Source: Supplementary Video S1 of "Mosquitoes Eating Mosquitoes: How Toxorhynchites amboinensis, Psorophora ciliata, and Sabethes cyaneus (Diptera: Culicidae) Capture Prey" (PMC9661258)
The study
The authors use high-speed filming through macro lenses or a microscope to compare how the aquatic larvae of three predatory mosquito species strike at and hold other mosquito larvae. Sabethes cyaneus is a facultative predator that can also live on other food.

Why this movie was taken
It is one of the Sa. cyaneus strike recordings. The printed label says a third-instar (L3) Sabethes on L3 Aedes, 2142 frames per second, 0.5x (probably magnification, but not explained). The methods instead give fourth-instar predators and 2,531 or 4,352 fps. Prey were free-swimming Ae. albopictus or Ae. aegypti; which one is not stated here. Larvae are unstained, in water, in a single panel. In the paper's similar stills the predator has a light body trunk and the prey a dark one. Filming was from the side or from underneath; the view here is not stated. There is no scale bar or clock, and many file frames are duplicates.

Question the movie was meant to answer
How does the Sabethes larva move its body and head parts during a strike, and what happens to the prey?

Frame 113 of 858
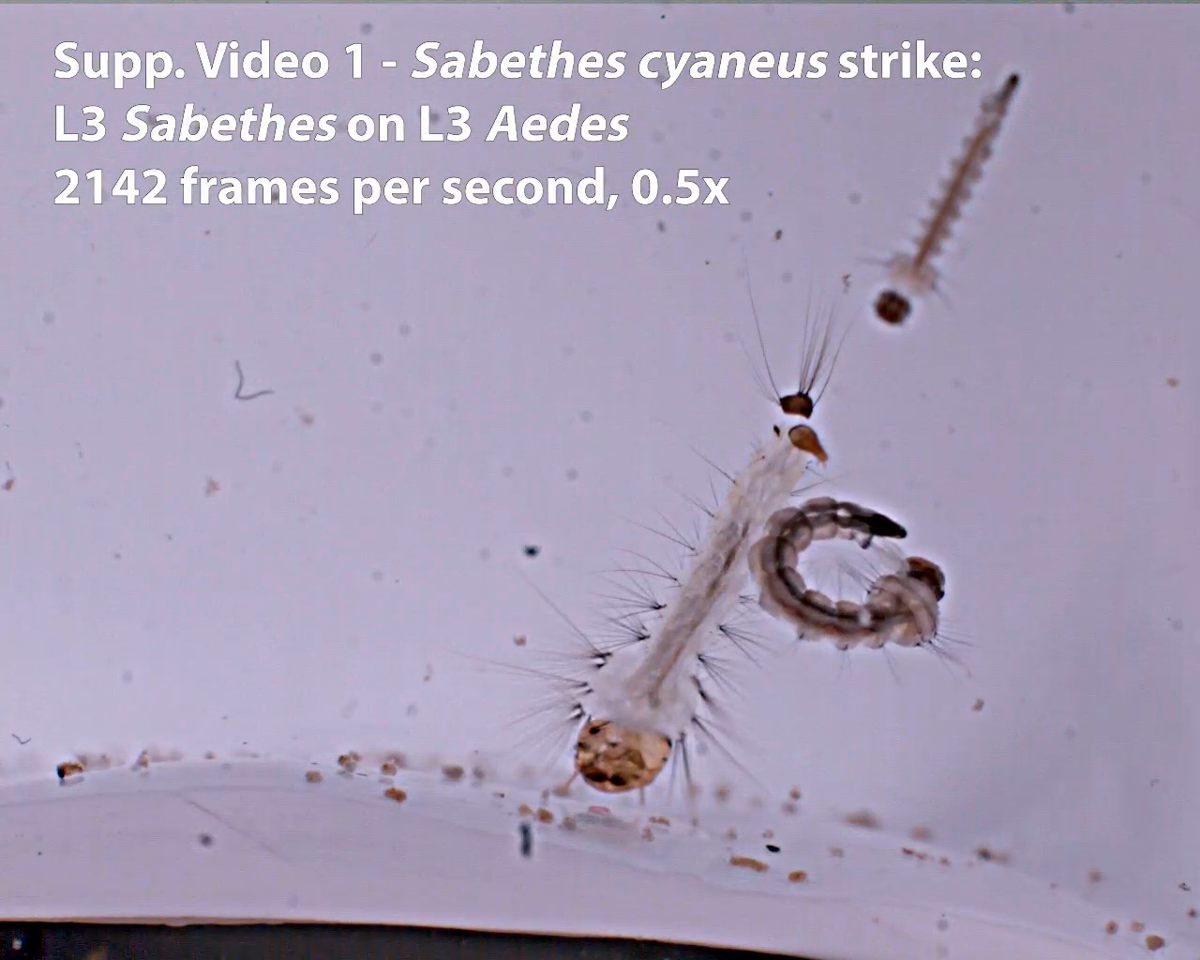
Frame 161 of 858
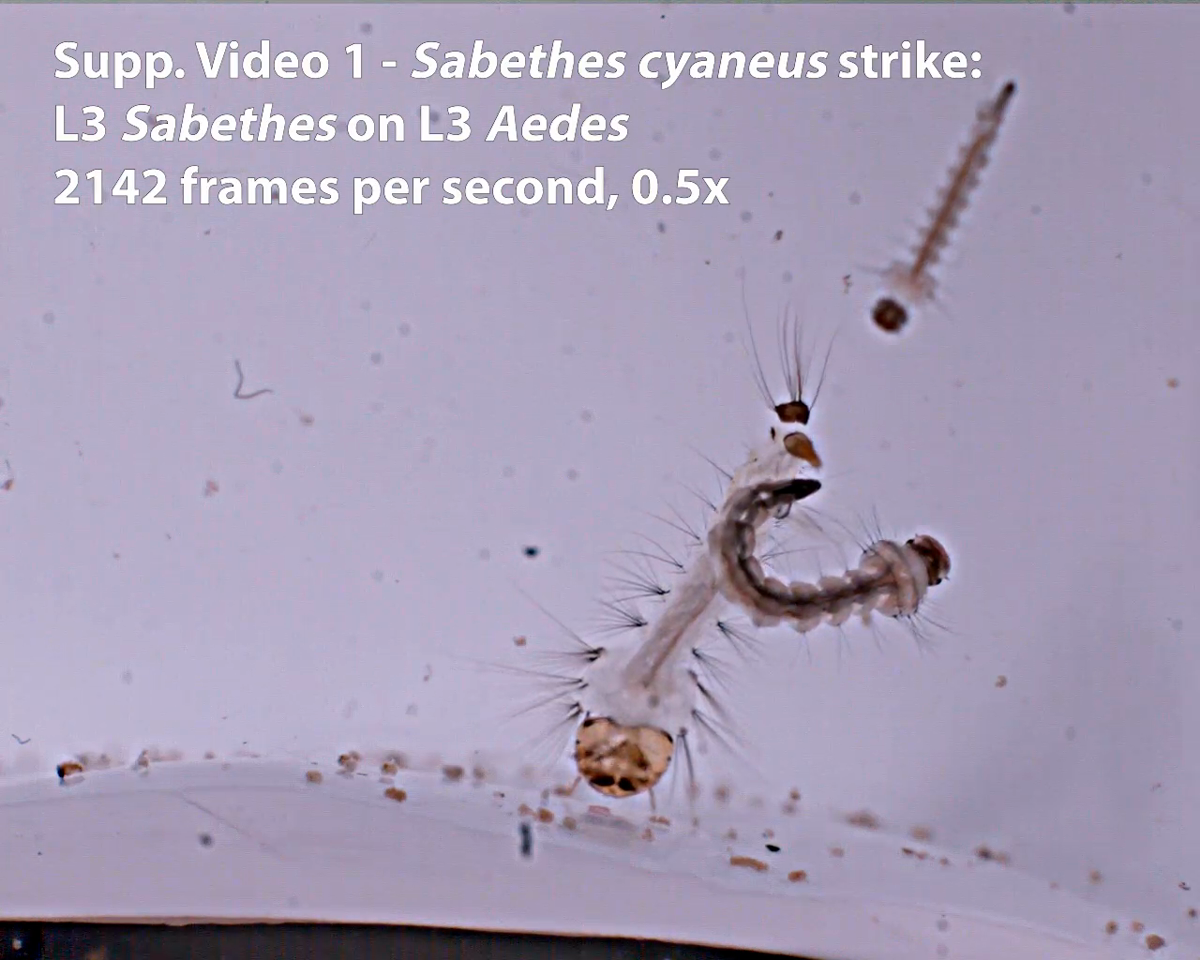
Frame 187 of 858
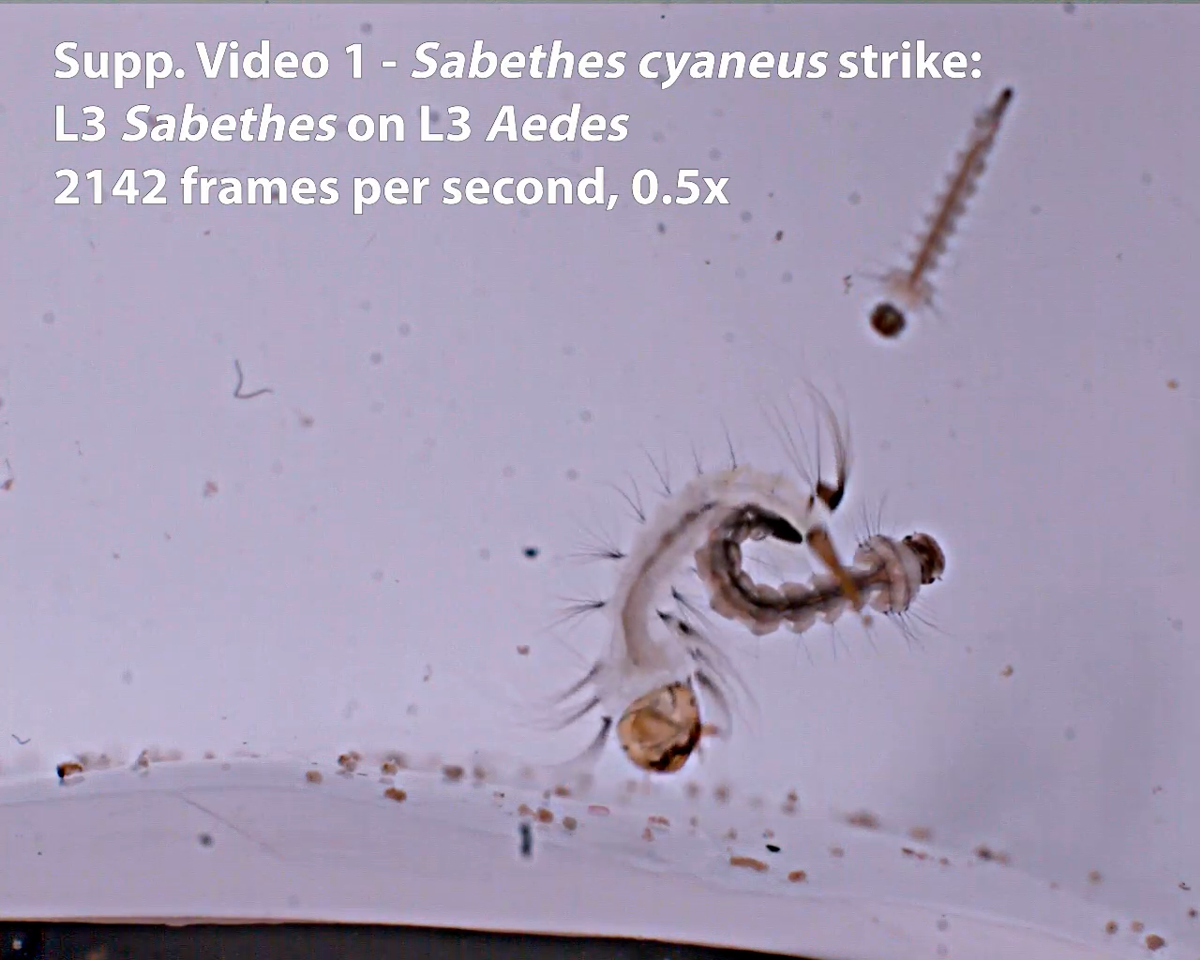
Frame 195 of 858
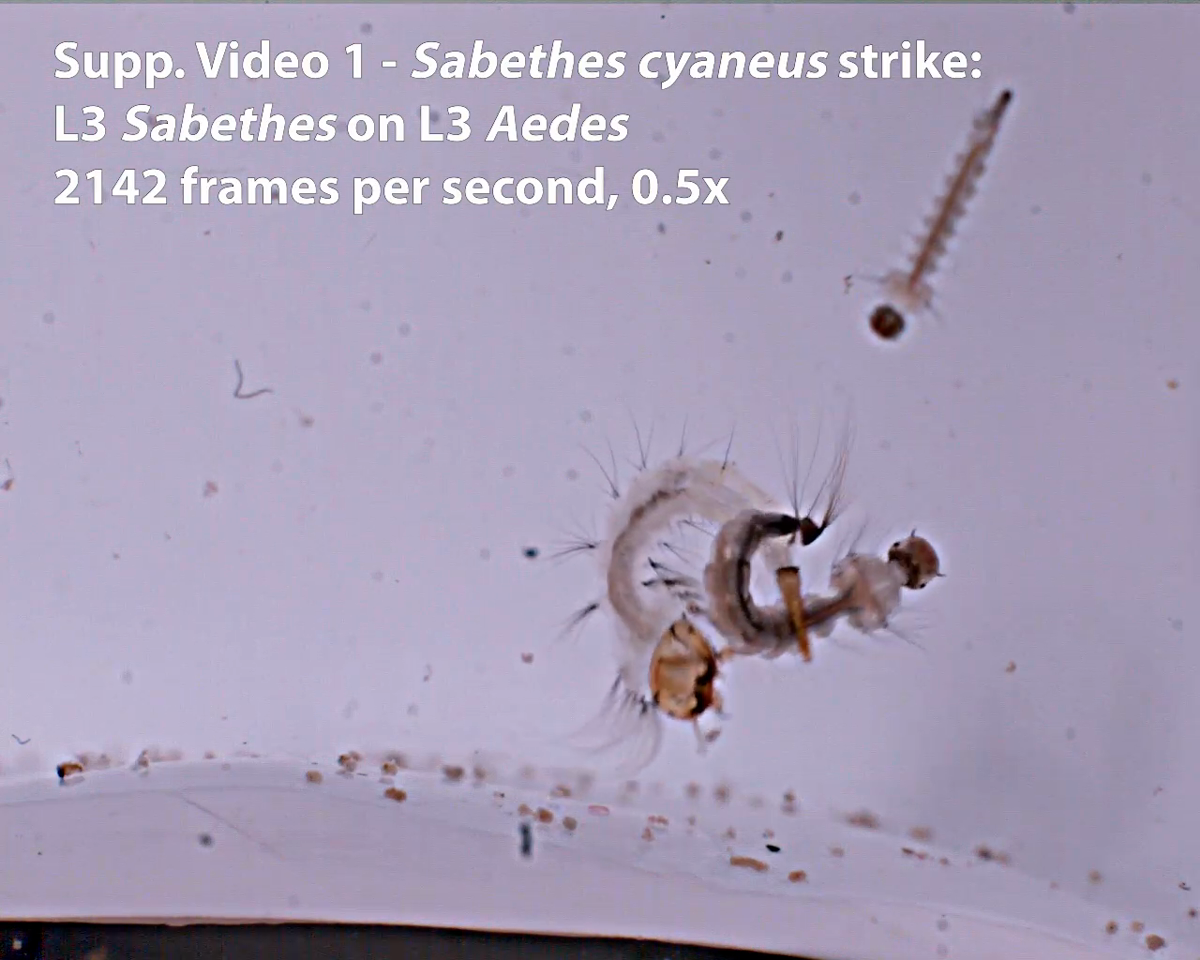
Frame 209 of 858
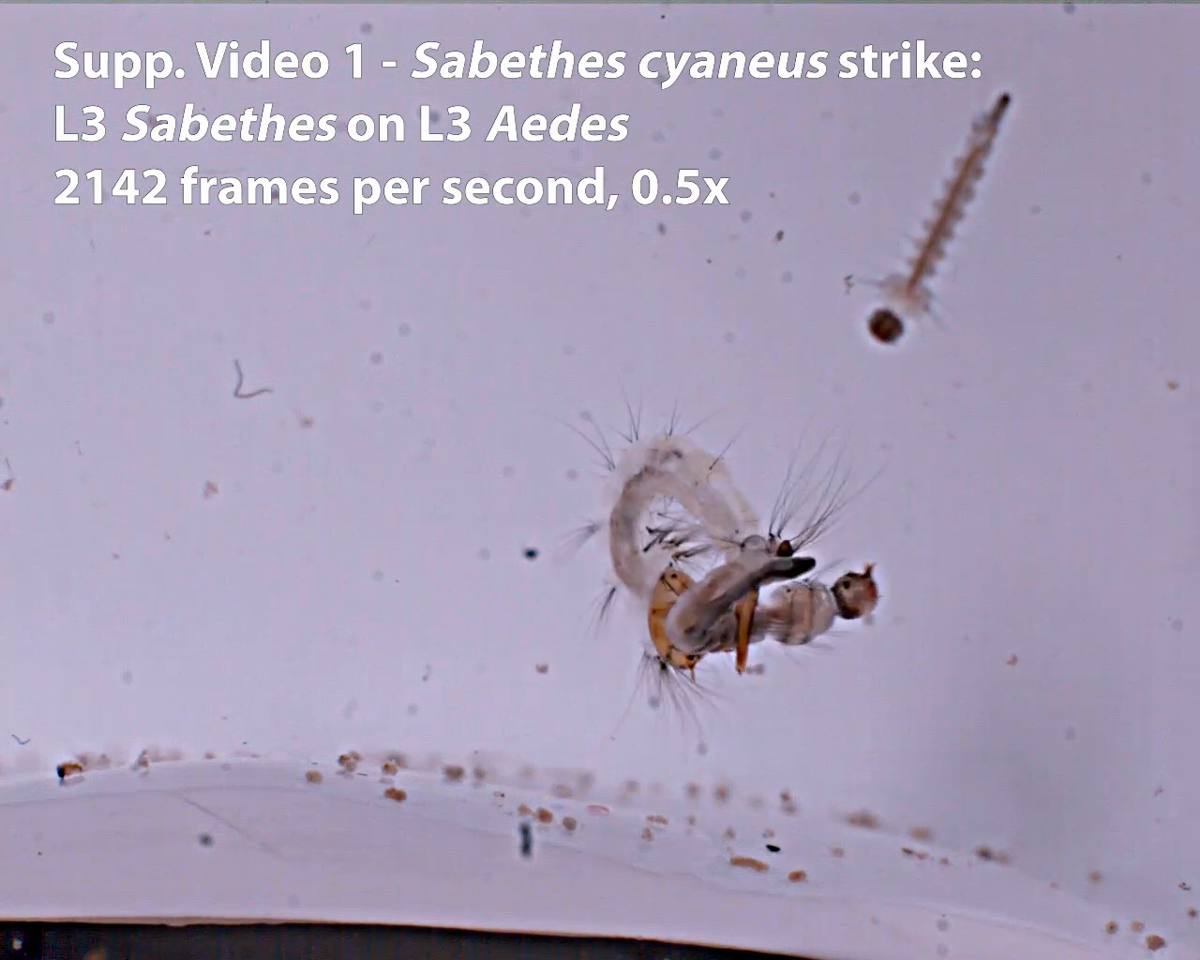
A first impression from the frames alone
The mouthparts may open before the head reaches the prey. Seen: paired dark tips show at the front of the head by 161-172, before the trunk arches, and at 187-196 the dark, notched mouth edge faces the prey with a separate stout projection standing out, before head and prey meet. Inference: mandibles or maxillae may gape early, so the siphon and body curl deliver prey into an already open trap rather than jaws opening on contact. The head rolls at the same time, which could merely expose parts that were always in that position.

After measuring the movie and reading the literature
Predatory mosquito larva opens jaws before contact
In all five filmed strikes, a Sabethes mosquito larva had its grasping mouthparts out before its head met the prey, as the source paper already says and shows with stills that appear to come from this recording, whereas the earlier dark spots on its head are parts turning into view as the head rolls.

Two limits first: mandible angles cannot be resolved in these films, and in the main movie the maxilla angle could not be measured against capsule landmarks because the head rolls.

A Sabethes cyaneus larva catches prey by folding its body so that the breathing siphon hooks the victim and sweeps it to the mouth. The first reader asked whether the mouthparts open before prey arrives, and worried that head roll might only reveal fixed parts. Each idea is right, for different frames.

The paired dark spots of frames 161-172 are not an opening. They are present in frame 1. Their area rises about 25% up to frame 141 while the head rolls into view, then stays level (666, 658 and 663 px at 141, 161 and 177), and they never leave the head outline. Their position fits the mouth brushes of Fig. 1a better than jaw tips (inference).

The stout projection is a real movement. Until 179 only the two antennae leave the head; a bump appears at 181, and at 183 a stub stands out with both antennae still visible. That onset is by eye; a colour mask finds it only from 185. Head and prey first overlap at about 195-199. The siphon begins to turn earlier, from 48.5 degrees at 161 to 76.6 at 177.

The maxillae are out before head contact in 5 of 5 Sabethes strikes, S1-S5. The best test of head roll is S5: a toothed flap extends from under 6 px to 16 px while the head centre stays within about 2 px. The mouth's final contact in S5 is hidden, but the head is still clear of the prey when the flap is out. S3 also opens on a nearly still head, though its mask trace is noisy. The shape matches the open maxilla of Fig. 1b. The trigger and any benefit are untested, and the clips may share individuals.

The source paper, PMC9661258, already says this: maxillae and mandibles open before a strike, and the siphon pulls prey into the outstretched mouthparts. Fig. 2b,c appear to be stills of this recording, captioned accordingly, and Fig. 3 draws the order.

What is left is small: maxillae opened ahead of the arch in 2 of 5 strikes and with it in 3 of 5. Those two are also the more lateral views, so this is a lead only. The inference is supported, part of its stated evidence is not, and the result is the paper's own.

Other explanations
(a) Head roll merely exposes fixed parts: very likely (about 95%) for the dark pair at 161-177. For the projection about 3%: it appears with both antennae visible in the main movie, and in S5 extends on a still head. Capsule-landmark angles could not be measured in the main movie itself.
(b) An antenna seen end-on: under 3%; both antennae are visible with it at 183.
(c) Compression or blur: under 1%; it persists over several frames, recurs in four other movies and is in the published stills.
(d) Jaws open only on contact: under 2%; 0 of 5 strikes show it.
(e) The dark pair are mandible tips: less likely than mouth brushes, which sit at the front corners in Fig. 1a; not settled.

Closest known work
PMC9661258 (source paper, opened and read): same event, apparently the same recording, same conclusion. It differs only in giving no frame-by-frame lag from siphon turn to maxilla opening to contact, and no comment on variation of that lag. What is left as new: essentially nothing beyond that unmeasured variation. It also reports that Toxorhynchites brushes and mandibles open as the head is thrust at prey. Talaga et al. 2016 and Linley 1990 are cited by it; not opened. Searches returned no other Sabethes strike study; PMC12582407 (snakes) and PMC11586519 (stickleback) were seen as search results only.

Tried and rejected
Treating the dark pair as an opening signal: rejected, present from frame 1. Ring segmentation as an opening angle in the main movie: contaminated by setae, antennae and prey, and it missed the stub at 181-183. Spur-reach measure: clean in S5; in S3 it also picks up antenna, setae and trunk pieces, so only the picture and the upper spur (6.4 to 16 px, 241-415) were used. Lags in milliseconds: dropped, no reliable clock. Mandible angle: not resolvable.

